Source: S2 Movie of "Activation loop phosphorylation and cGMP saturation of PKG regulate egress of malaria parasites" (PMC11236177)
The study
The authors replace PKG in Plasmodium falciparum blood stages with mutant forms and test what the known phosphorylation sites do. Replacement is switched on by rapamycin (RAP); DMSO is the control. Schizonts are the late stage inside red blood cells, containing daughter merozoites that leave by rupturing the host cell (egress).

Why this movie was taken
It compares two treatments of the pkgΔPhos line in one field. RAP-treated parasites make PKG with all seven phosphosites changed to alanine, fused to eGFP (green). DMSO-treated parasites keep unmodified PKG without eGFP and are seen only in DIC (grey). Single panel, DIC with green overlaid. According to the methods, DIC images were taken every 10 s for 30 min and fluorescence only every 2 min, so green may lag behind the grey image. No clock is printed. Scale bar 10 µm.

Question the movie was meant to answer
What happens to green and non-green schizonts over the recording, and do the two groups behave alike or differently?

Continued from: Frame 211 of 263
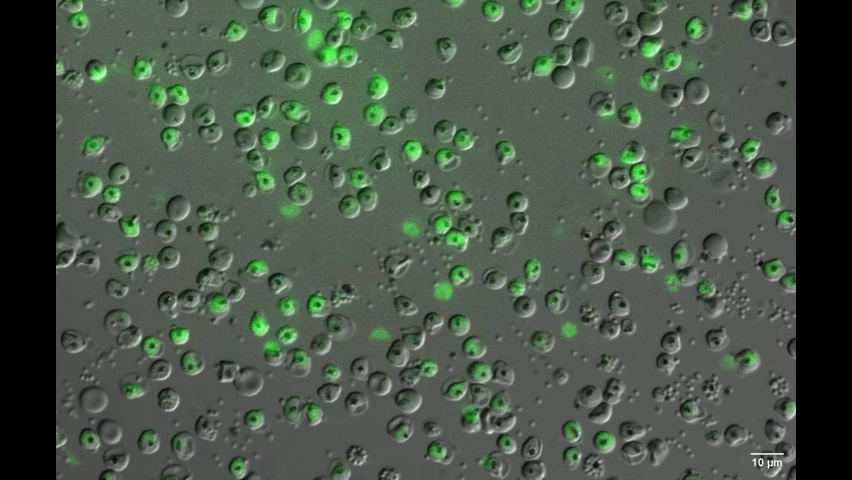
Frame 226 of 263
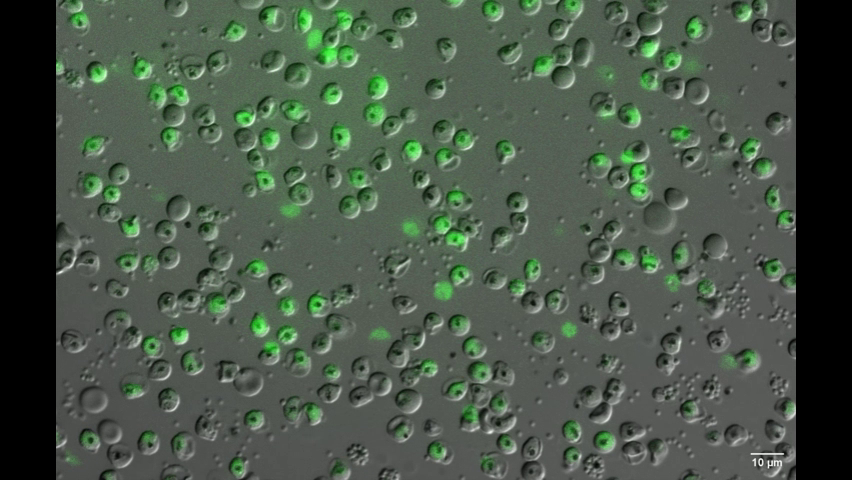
Egress stays quiet: I see no clear new rupture in either group. The unlabelled parasite near the lower edge, left of centre, keeps its flower of distinct merozoites around the haemozoin, as does the one at the upper left edge. Their persistence makes a momentary tumble unlikely. By frame 226 the daughters of the first begin to stand apart slightly but do not scatter. Either the red cell membrane still holds them after vacuole breakdown, or they are free and stuck together, so I cannot yet count either cell as completed egress. Older merozoite crowds at right also hold much the same extent.

The eGFP-positive schizonts still keep their daughters, including segmented ones. One in the crowded group at lower centre, partly off its patch, takes on a more scalloped edge by frame 226 against a deformed red cell, but it sheds nothing. This still fits mutant PKG failing or being slow to trigger vacuole rupture.

In the group at upper right, the unlabelled schizont slides farther off the vacant eGFP patch, while a labelled one left of centre lies a little more under its own. Both are parasite movement against old fluorescence, not kinase release or relocation.

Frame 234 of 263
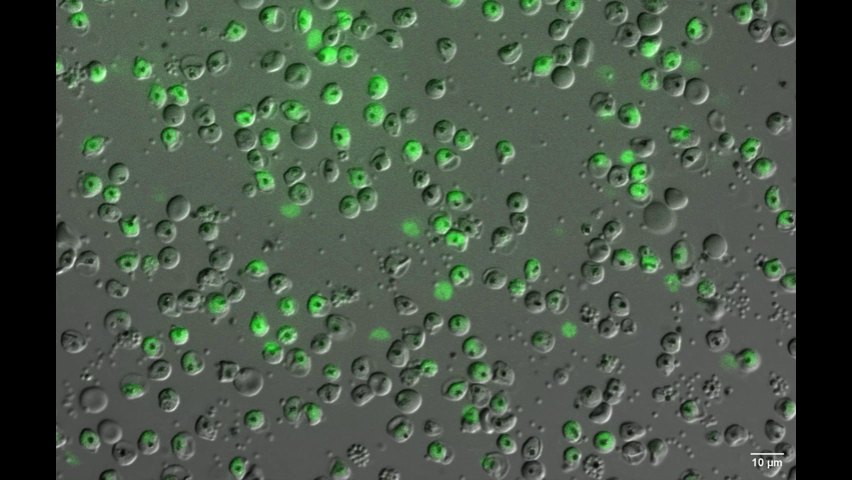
Egress resumes with two ruptures in the same image step. At the left edge of the lower half of the field, an unlabelled schizont, presumably a DMSO control, keeps a compact outline beside an intact neighbour until frame 233, and at frame 234 a crowd of merozoites and the haemozoin occupy its place. At the upper left edge, the unlabelled or faintly labelled schizont that had formed a flower opens at frame 234 too: its daughters spill past the old outline and reach the labelled neighbour. This second cell held its flower for six images before opening, which fits vacuole breakdown followed by a separate break of the red cell membrane; in other work the red cell opens several minutes after the vacuole (PMC13183284). Two late openings fit controls reaching the cGMP-PKG trigger at different times.

I see no clear opening of an eGFP-positive schizont. The labelled cell struck by the new merozoites stays whole, and segmented ones still hold their daughters, consistent with a delay or block before membrane rupture. In the group at upper right, the drifting unlabelled schizont leaves the vacant eGFP patch completely and looks flatter, but sheds no merozoites.

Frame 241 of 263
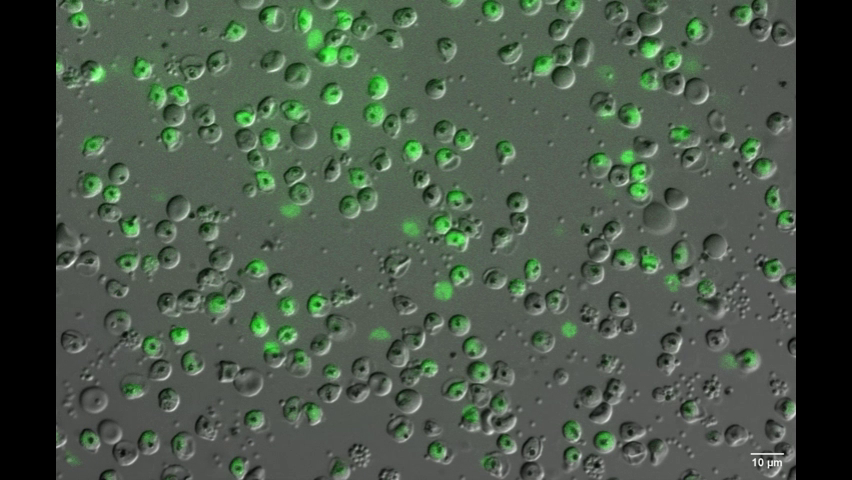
Egress is quiet again: I see no clear new rupture in either group. The daughters of the two controls that opened by frame 234, at the left of the lower half and at the upper left edge, stay clustered near their haemozoin and do not regain a host outline. The unlabelled parasite near the lower edge loosens further: its flower lengthens and a daughter stands apart at its margin, with no host rim around it. Its daughters are probably free by now and held together mainly by adhesion.

Several eGFP-positive schizonts, including segmented ones, still hold daughters around haemozoin close to the end of the recording. This fits phosphosite-mutant PKG failing, or being very slow, to trigger vacuole rupture, and more controls have now passed them.

Near the upper left edge, a labelled schizont touched by the newly freed merozoites slides partly off its fixed eGFP patch, and another left of centre in the lower half does so slightly. Both keep their haemozoin and shed no visible merozoites, so this is whole-cell movement against old fluorescence. An unlabelled cell in the lower middle also shifts and tilts against its neighbour without opening.

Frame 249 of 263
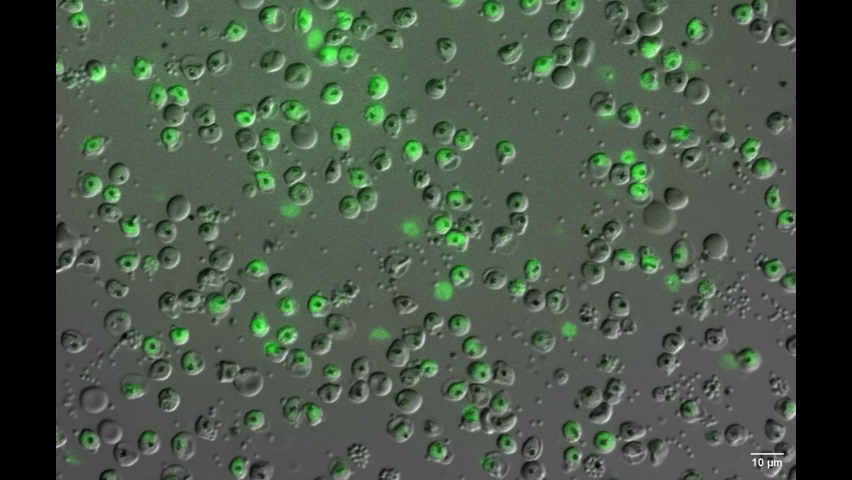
An eGFP-positive schizont in the upper middle changes for the first time: it is smooth-rimmed until frame 248, and by frame 249 part of its outline is knobbly, as if its daughters had become distinct. It sits squarely under its own strong eGFP signal and has not moved, so its mutant identity is secure. The change resembles, more weakly, the flower step of the controls, so its vacuole may have broken and the mutant block might be a delay rather than absolute. No merozoites leave it, so I hold this as tentative. The other labelled schizonts stay closed.

Beside the right-hand crowd, an unlabelled, smeared and tilted body gives way to a rounder cell with daughters visible inside it. It has also shifted, so it may simply have rolled into focus, but rounding with distinct daughters is what a schizont close to egress would show. I see no completed release in this interval.

The labelled parasite near the upper left edge slides back under its eGFP patch, and the unlabelled schizont at upper right moves farther from the vacant patch; both are whole-cell drift.

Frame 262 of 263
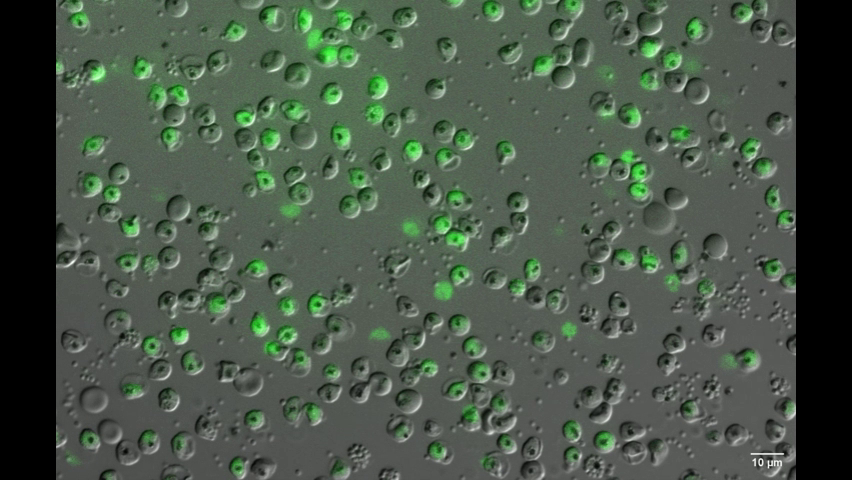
An unlabelled schizont beside the right-hand merozoite crowd, presumably a DMSO control, egresses. It is still a round cell with visible daughters until frame 255, and in the next image, at frame 256, they lie loose around its haemozoin below a labelled neighbour. The rounding just before release fits the known order, in which the vacuole rounds up and breaks before the red cell membrane gives way (PMC11731718). A faint eGFP patch nearby is no stronger than background signal in other unlabelled cells, so control identity is likely.

The eGFP-positive schizont touching this rupture stays closed with segmented daughters, as do other labelled cells. The one in the upper middle becomes a little more knobbly but stays in place and sheds no merozoites. That strengthens the idea of late vacuole breakdown in this mutant without showing egress.

Near the end, unlabelled schizonts have repeatedly ruptured, whereas I have followed no labelled rupture. This fits phosphosite-mutant PKG being unable or slow to trigger egress, but many unlabelled cells also remain intact, and fixed fluorescence means drifting cells must be traced back to be assigned.

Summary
*P. falciparum* schizonts build merozoites inside a vacuole within a red blood cell. From other work, cGMP-activated PKG triggers calcium release and SUB1 discharge, then both enclosing membranes break. The 263 frames show only 35 separate images, each held for seven or eight frames. At 10 s per image they would span about 6 minutes; over the stated 30 minutes, about 53 s each. I therefore give times as frames.

Ten unlabelled or very faint schizonts, presumably DMSO controls, ruptured: one by frame 16, one by 24, two by 54, one by 69, a long-held rosette by 121, one by 166, two by 234 and one by 256. Each opened within one image step, followed by slow merozoite dispersal. The one at the upper left edge formed a flower of daughters at frame 189 and opened at 234, suggesting vacuole breakdown first and red cell rupture later.

I followed no eGFP-positive schizont through a rupture. Of roughly 120 labelled spots, about 100 kept the same outline in place from first to last image, and the displaced mutants I could trace stayed intact. The eGFP image never refreshes, so DIC alone reports fate, and displaced signal reflects parasite movement, not kinase release.

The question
The groups behave differently: unlabelled schizonts repeatedly egress, whereas labelled ones stay whole. Frames 16, 24, 54, 69, 121, 166, 234 and 256 show the control ruptures; frame 262 shows labelled schizonts still closed, including one touching the last rupture.

The movie answers the question largely. It supports a strong egress defect or delay with phosphosite-mutant PKG, but many unlabelled cells also stay intact and I have no complete control count. A loose, faint cluster at lower right is more likely an earlier control than a mutant egress. The movie cannot separate delay from permanent block, or show kinase activity or PKG level. The eGFP tag alone is an unlikely cause, because in the companion movie with unmutated, tagged PKG a labelled schizont opens.

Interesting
1. Several mutants look segmented yet stay closed, and one in the upper middle becomes knobbly at frame 249 and more so by 256. Mutant PKG may permit daughter formation and occasional late vacuole breakdown. I am fairly sure of segmentation, moderately sure of the late change, unsure of its cause. Longer imaging with refreshed eGFP, a vacuole marker and SUB1-processing assays would test this; a calcium ionophore could test whether the block lies upstream of calcium.

2. Some unlabelled parasites pass through a persistent flower stage: right of centre until frame 120, upper left from 189 to 233, and near the lower edge from 204, loosening without scatter. In other work the red cell opens about 7 minutes after the vacuole (PMC13183284). The red cell membrane may hold the daughters, or they may stick together. Membrane dyes and a protease inhibitor such as E64, which holds merozoites within the red cell membrane, would help.

3. Labelled schizonts touching ruptures do not open (frames 54, 234 and 256), and control openings are staggered. Triggering is probably cell-autonomous, with moderate confidence. Tracking control neighbours with a calcium reporter would test this.

